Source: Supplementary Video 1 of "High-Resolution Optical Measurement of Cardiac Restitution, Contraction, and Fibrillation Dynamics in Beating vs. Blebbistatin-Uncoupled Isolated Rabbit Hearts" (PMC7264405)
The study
The authors image isolated, Langendorff-perfused rabbit hearts stained with the voltage-sensitive dye Di-4-ANEPPS, with and without the contraction inhibitor Blebbistatin, and combine numerical motion tracking with two-wavelength (ratiometric) imaging to reduce motion artifacts.

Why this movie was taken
It illustrates the tracking step. One camera records the anterior left ventricular side while blue (460 nm) and green (523 nm) excitation alternate every frame, and the two resulting videos are tracked separately, without attached markers. Grey is dye fluorescence. Two panels side by side show the heart; blue and green dots are tissue coordinates tracked in the blue and green videos, overlaid (blue dots on top at left, green at right), with only a subset of points drawn. The panels are presumably the blue (left) and green (right) videos. The heart is presumably without Blebbistatin; pacing is not stated. Acquisition was 250 frames per second per channel; playback speed is unknown. No clock or scale bar.

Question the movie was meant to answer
How does the heart surface move, and how do the positions tracked in the two channels compare?

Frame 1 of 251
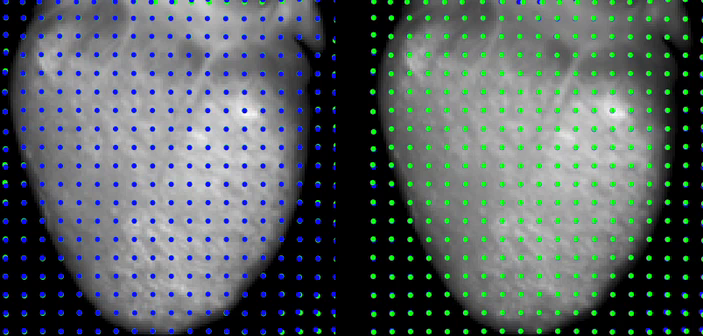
This is an isolated rabbit heart kept alive by Langendorff perfusion, in which solution driven backward into the aorta closes the valve and feeds the coronary arteries. The anterior left ventricular side faces the camera, tapering from the base, where darker grooves and folds probably mark the atrial border, to the apex. Normally an action potential spreads from myocyte to myocyte through gap junctions. Calcium entering each cell triggers further release from the sarcoplasmic reticulum, the sarcomeres shorten, and the obliquely wound fibre layers make the wall shorten, thicken and twist. Di-4-ANEPPS sits in the cell membranes and its spectrum shifts with voltage, but a moving wall also changes the light reaching each pixel. The experiment therefore asks whether the two excitation channels, tracked separately, follow the same piece of muscle, so that their ratio can report voltage in a beating heart.

The ventricle appears to be at or near the tracking reference shape: the points form an almost regular lattice across it, and the two channels' positions nearly coincide on muscle. They separate mainly beyond the epicardial edge, where there is no tissue texture to follow. A reference shape is only the frame the tracker was told to compare with, so a regular lattice and a smooth outline do not show that the muscle is relaxed. One frame cannot establish the phase or show electrical activity.

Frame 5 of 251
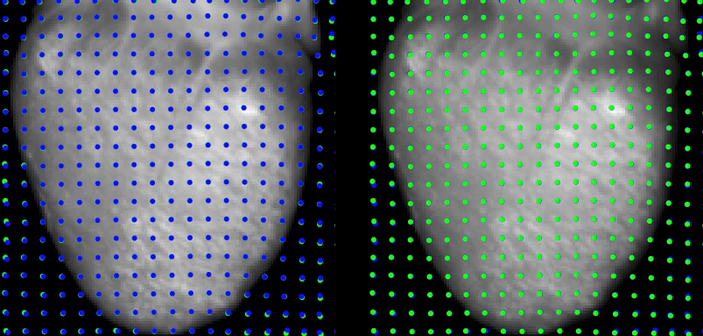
The ventricle is probably repolarising after an action potential that began before the first frame. Across the muscle, emission under 523 nm excitation rises by about 1% relative to emission under 460 nm. The two channels respond differently to voltage, while changes in illumination are largely shared, so this ratio change points to membrane potential. A steady rise alone cannot yet show a whole action potential.

As the ratio recovers, basal and mid-lateral muscle rides baseward by about a sixth of the lattice spacing, the mid-anterior wall by about half as much, and the apex by a twentieth, while the opposite flank barely shifts. Most of this is a small lift and tilt of the whole heart. The anterior wall lengthens from base to apex by only about 0.3%, as expected if weakly shortened myocytes are letting go. Next to this region the lobe above the groove, probably the left atrial appendage, draws inward. An atrial pull could add to the lift, but nothing here records atrial activation.

Both channels follow the displacement almost identically on muscle, which supports real tissue movement over a voltage-dependent brightness change misread as motion.

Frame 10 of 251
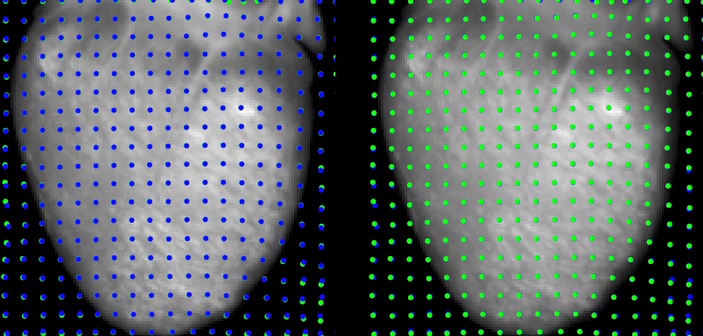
The ventricle continues to repolarise, and its weak contraction unwinds. The emission ratio between the two excitation channels climbs by nearly 2% across the muscle, and the anterior surface narrows across by about 0.8% while lengthening from base to apex by about 0.4%.

Mid-lateral and mid-anterior muscle slides about a sixth of the lattice spacing toward the opposite, probably right ventricular, flank. The apex goes the same way by about a tenth. Both margins shift little sideways, although the lateral margin slips apexward by about a tenth. A shift in one direction from base to apex looks more like the whole curved surface turning than the opposing rotations of systolic torsion. Some of it is therefore bulk rotation, and the remainder is the narrowing of a relaxing wall.

The probable left atrial appendage swings outward, and the cleft beneath it opens and darkens. Its myocytes may be relaxing and the lobe refilling, or the moving base may be carrying it.

The channels still agree on muscle and diverge mainly in the background beside the apical margin, where mismatch says nothing about the wall.

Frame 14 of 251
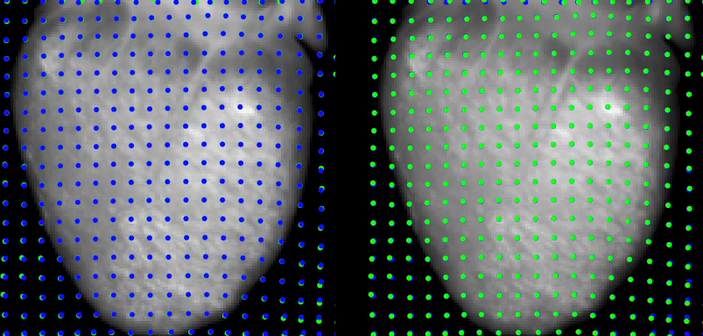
The ventricle completes its repolarisation and approaches electrical rest. The emission ratio between the excitation channels creeps up by less than 1% and levels off, while the wall goes on relaxing slowly: it lengthens by about 0.3% from base to apex and narrows across by about 0.5%. Mechanical relaxation thus trails the voltage slightly, as expected while calcium is still being pumped back into the sarcoplasmic reticulum.

Mid-anterior and mid-lateral muscle moves baseward by less than a tenth of the lattice spacing, slowing toward the end, while the apex moves baseward even less. The sideways slide toward the opposite flank shrinks to about a twentieth of the spacing. The outline keeps its width, so the change lies within the surface and is very small.

No region shows a new depolarisation, so early contraction near the base pulling on unactivated apical muscle is unlikely. Elastic return of a compliant wall is sufficient. The atrial lobe drifts only slightly outward, which gives little reason to invoke a fresh atrial pull. Both channels record the same shift on muscle.

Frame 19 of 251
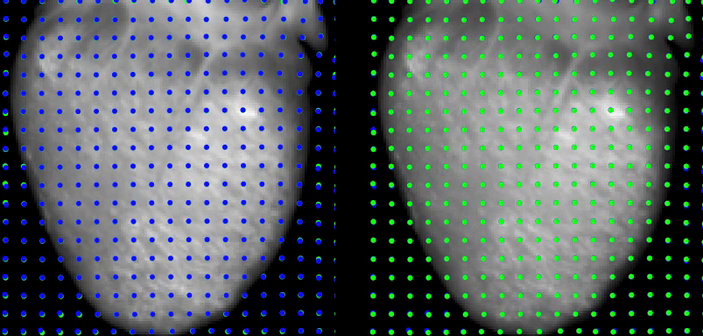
The ventricle fires a new action potential, and this beat drives the movement. Between about frames 17 and 19, emission under 523 nm excitation drops abruptly by several percent across the visible muscle. Emission under 460 nm changes far less over the mid-anterior wall, so shared illumination or motion cannot explain the drop. Nearly all sites fall within about two frames of each other, which means one coordinated activation of the anterior surface rather than many wandering wavelets.

The wall answers at once. It shortens from base to apex by about 0.6% and widens across by about 1%. Mid-lateral muscle slips apexward and outward by up to about a fifth of the lattice spacing, and the lateral base by about half as much. The probable left atrial lobe swings outward. The contraction is weak, and I see no clear narrowing of the outline as in ejection.

The points again approach a regular lattice, but they do so because the muscle has just been activated, not because it has recoiled to rest. The earlier slow slide therefore belonged to relaxation after a previous beat. The channels remain matched on muscle, and the surface texture moves with the points.

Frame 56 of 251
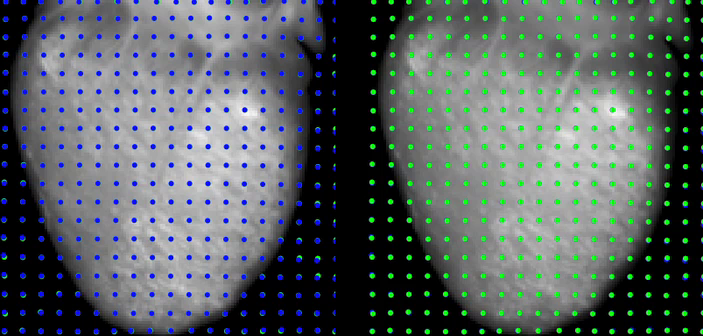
The ventricle keeps firing regular, coordinated action potentials. Two more upstrokes cross the visible surface near frames 37 and 55, about 18 frames apart, each nearly simultaneous and followed by slow repolarisation over much of the cycle. If every camera frame is shown, a cycle lasts about 74 ms (13.6 Hz). That is well above the 5.9 Hz at which electrical pacing of the rabbit left ventricle still captured 1:1 (PMC5400084), so this is either a very fast organised tachycardia or, more probably, a paced or regular rhythm shown with frames skipped. Disorganised fibrillation fits poorly.

Each upstroke brings the same small deformation, a base-to-apex shortening of about 1% with widening across. The larger shifts vary more. Mid-lateral muscle rides baseward by over a quarter of the lattice spacing before the first upstroke but only about half as far before the second, and the apex swings sideways by about a quarter. Bulk swinging of the heart probably adds to the contraction.

The muscle is again near its reference shape, just after depolarisation, so that shape is not a resting state. I see no lasting contracture or dilation. The channels agree on muscle throughout, separating mainly off the tissue.

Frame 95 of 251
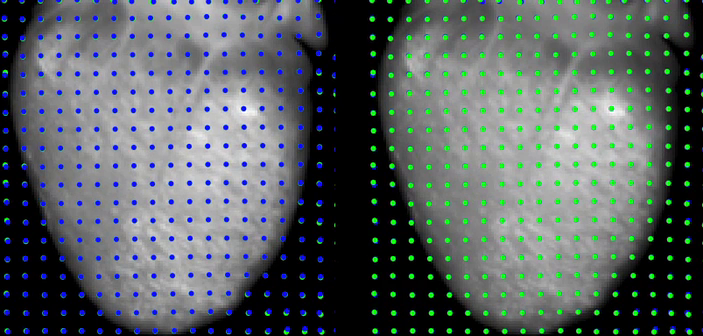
The ventricle keeps its regular electrical rhythm, with upstrokes near frames 73 and 91, each crossing the visible surface almost at once. The spacing stays at about 18 frames and the emission-ratio swing does not change, so the drive to contract is steady.

Movement has two phases in the latest cycle. While the membrane repolarises, tissue at the lateral apical edge slips apexward first. Mid-lateral muscle then slides toward the opposite flank by about a quarter of the lattice spacing and, late in the cycle, baseward by about a fifth, with the lateral margin following less. This slow phase accompanies relaxation: the anterior surface narrows across and lengthens from base to apex. When the next upstroke arrives, the muscle springs outward and apexward within about four frames as the wall shortens from base to apex by about 1%. The fast phase is therefore the contraction and the slow phase the release.

The baseward ride before the second upstroke is larger than before the first, although the electrical signal is the same, so part of the motion does not come from this wall's own beat.

The ventricle still shows no ejection. The channels stay matched on muscle; their separation lies mostly in background beside the lateral apical edge.

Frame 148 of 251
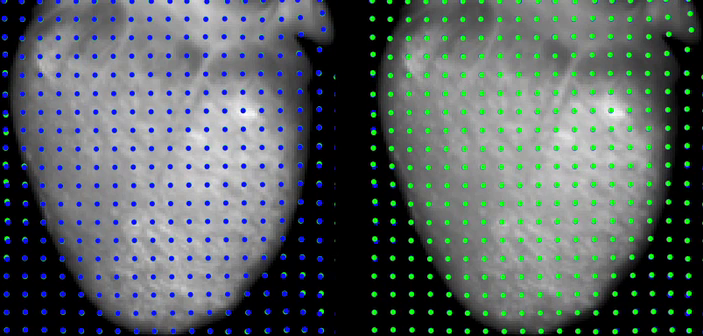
The ventricle fires on schedule, with an upstroke near frame 145, about 18 frames after the previous one and with the same emission-ratio swing. Its movement is nevertheless not an exact copy of earlier rounds. During repolarisation, mid-lateral muscle slides toward the opposite flank by about a third of the lattice spacing, against about a quarter before, and creeps baseward. The lateral margin follows less. At the upstroke the muscle springs apexward by about a fifth of the spacing in two or three frames, and its sideways return lags behind.

Eighteen frames after the interval began, that sideways return is incomplete, and the probable left atrial lobe sits farther outward and baseward, opening the cleft. Because voltage timing and size are unchanged, cycle length does not explain the difference. The mechanics vary from beat to beat on top of a steady electrical drive, so bulk swinging of the heart or a pull from the atria or another wall is more likely than a drifting re-entrant wave. The large outward swing of the lobe could be its own contraction cycle or dragging by the base.

Ventricular width and length remain unchanged, arguing against progressive contracture or dilation. The channels still match on muscle, even through the larger excursion.

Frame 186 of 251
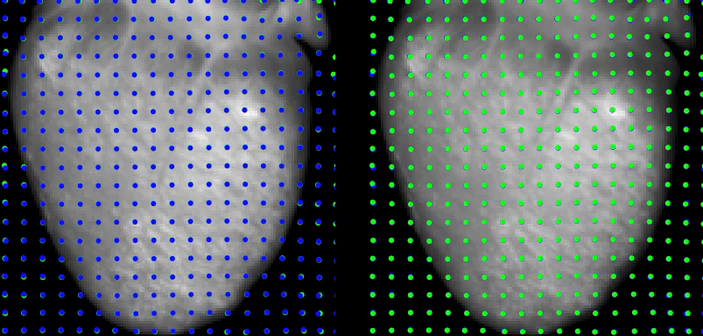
The ventricle remains in its steady electrical rhythm, with an upstroke near frame 182, and the large excursion persists. While the membrane repolarises, mid-lateral muscle slides by more than a third of the lattice spacing toward the opposite flank. The apex swings the same way by more than a quarter, so much of this is a turn or swing of the whole heart; the lateral margin follows by only about a seventh. When the upstroke comes, mid-lateral muscle springs outward by about a third of the spacing in some five frames, dips apexward and rebounds partly toward the base.

The fast phase is the contraction, because it starts with depolarisation and comes with base-to-apex shortening of just under 1%. The slow phase is relaxation and elastic return, with the surface narrowing across. The muscle thus lets go gradually and contracts briskly, even though the shortening is slight.

The probable left atrial lobe swings outward around the upstroke, so dragging by the ventricular base looks likely, though it does not exclude a beat of its own.

Overall ventricular size is unchanged, and no ejection is visible. The channels still match on muscle.

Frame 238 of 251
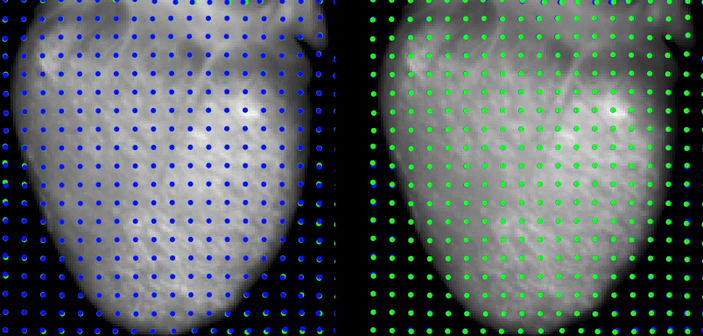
The ventricle sustains its regular beat, with upstrokes near frames 218 and 236, and its mechanical state has not clearly changed since the last note. After the first upstroke, mid-lateral muscle shifts quickly baseward by about a quarter of the lattice spacing, then slides more slowly toward the opposite flank by just over a quarter as the membrane repolarises. With the second upstroke it swings back outward and apexward in about five frames. The lateral margin shifts less sideways but eases apexward by about a seventh. The path is a loop because a fast contraction, a slow release and bulk motion of the heart follow one another; all regions depolarise nearly together, so a slowly travelling activation wave is not needed.

The probable left atrial lobe is far outward after the first upstroke and moves inward early in the cycle, but it swings outward only about half as far with the second. One ventricular beat is therefore not matched by one equal lobe swing, so passive dragging alone is not the whole story.

The unchanged outline excludes abrupt contracture or dilation over these cycles, but not slower calcium overload or fatigue. The channels match on muscle even during the fast phase; they part mainly in background, supporting ratiometry on the tissue itself.

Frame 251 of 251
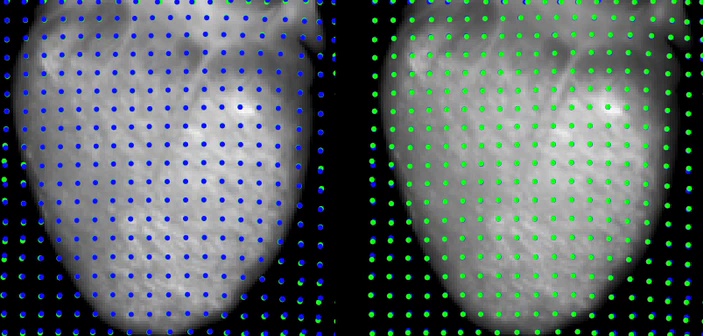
The ventricle repolarises from its last beat, and the movie ends with the membrane near rest, shortly before another upstroke would be due. Emission under 523 nm excitation climbs back by more than 3% relative to 460 nm and levels off.

The wall relaxes as it does so, lengthening from base to apex by about 0.7% and narrowing across by over 1%. Lateral-margin tissue first eases apexward by about an eighth of the lattice spacing. Mid-lateral muscle then moves baseward by about a seventh and toward the opposite flank by about a quarter. The apex swings in the same direction by about a fifth with little baseward motion, so much of the sideways shift is a swing or turn of the whole heart. The order of margin first and mid-wall second, also seen in an earlier cycle, falls within repolarisation and so does not trace an activation wave.

The probable left atrial lobe moves inward before the mid-lateral muscle shifts appreciably and later swings outward again, so passive dragging by the base cannot explain all of its motion.

The ventricle shows no ejection or lasting size change. The channels agree on muscle and part mainly in background beside the lateral apical edge, so both track the same tissue.

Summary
The ventricle fires regular, coordinated action potentials, and each is followed by a weak contraction without visible ejection. The dye reports the beats directly. About every 18.2 frames, emission under 523 nm excitation drops by about 4% over mid-anterior muscle while emission under 460 nm changes by less than 1%; the ratio then recovers over much of the cycle. Thirteen upstrokes occur, near frames 18, 37, 55, 73, 91, 109, 127, 145, 164, 182, 200, 218 and 236. Each crosses the visible surface within about two frames, and on average the apex leads the base by about one and a half.

At each upstroke the wall shortens from base to apex by about 1% and widens across by nearly 2%, in both channels alike. During repolarisation it slowly returns, and mid-lateral muscle slides toward the opposite flank by about a quarter to over a third of the lattice spacing. The fast phase is contraction and the slow phase relaxation. Outline and size show no lasting change.

If every camera frame is shown, the rhythm is 73 ms per beat (13.8 Hz). Electrical pacing of the rabbit left ventricle captured 1:1 only up to 5.9 Hz (PMC5400084), so frames were probably skipped, or this is a very fast organised tachycardia. Disorganised fibrillation is unlikely.

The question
The anterior surface moves by small periodic shifts that combine a weak beat with swinging and turning of the whole heart. Mid-lateral muscle moves most, over about a third of the lattice spacing. The apex swings sideways nearly as much, while both margins move about half as much sideways. Frames 14, 180 and 251 show displaced states. Frames 1 and 56–58 are near the reference shape, which falls just after depolarisation and is not rest. Positions tracked in the two channels agree on muscle to about 2% of the lattice spacing (under 5% for most points) and part mainly in textureless background, where the kymograph line also lies. Surface texture between the points moves with them. The movie answers the question well for in-plane motion; out-of-plane motion and the absolute accuracy of the voltage ratio are not shown.

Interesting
The three-cycle pattern in the kymograph, near frames 54, 108, 163 and 217, also exists in the muscle. Basal sideways motion repeats far better after 54 frames than after 18, and the whole image repeats best after 109 frames, or six beats, while the voltage signal repeats every beat. Slower movements with periods near 27 and 36 frames ride on the beat. The 27-frame baseward component is almost uniform from base to apex, so bulk swinging is likely. Confidence is high for the pattern and low for its source. Recording perfusion pressure, an electrocardiogram and a side view would test it.

The probable left atrial lobe makes its largest outward swings near frames 74, 111, 147, 184 and 220, every second ventricular beat. Two-to-one conduction between the chambers, alternating atrial filling or bulk swinging could cause this. Confidence is moderate for the pattern and low for the cause. An atrial electrogram would distinguish these.

The small apex-to-base delay could reflect a stimulus near the apex or early apical breakthrough from Purkinje fibres. Confidence is low, because the delay is only about one and a half frames. Stimulus markers and true frame times would settle both this and the heart rate.

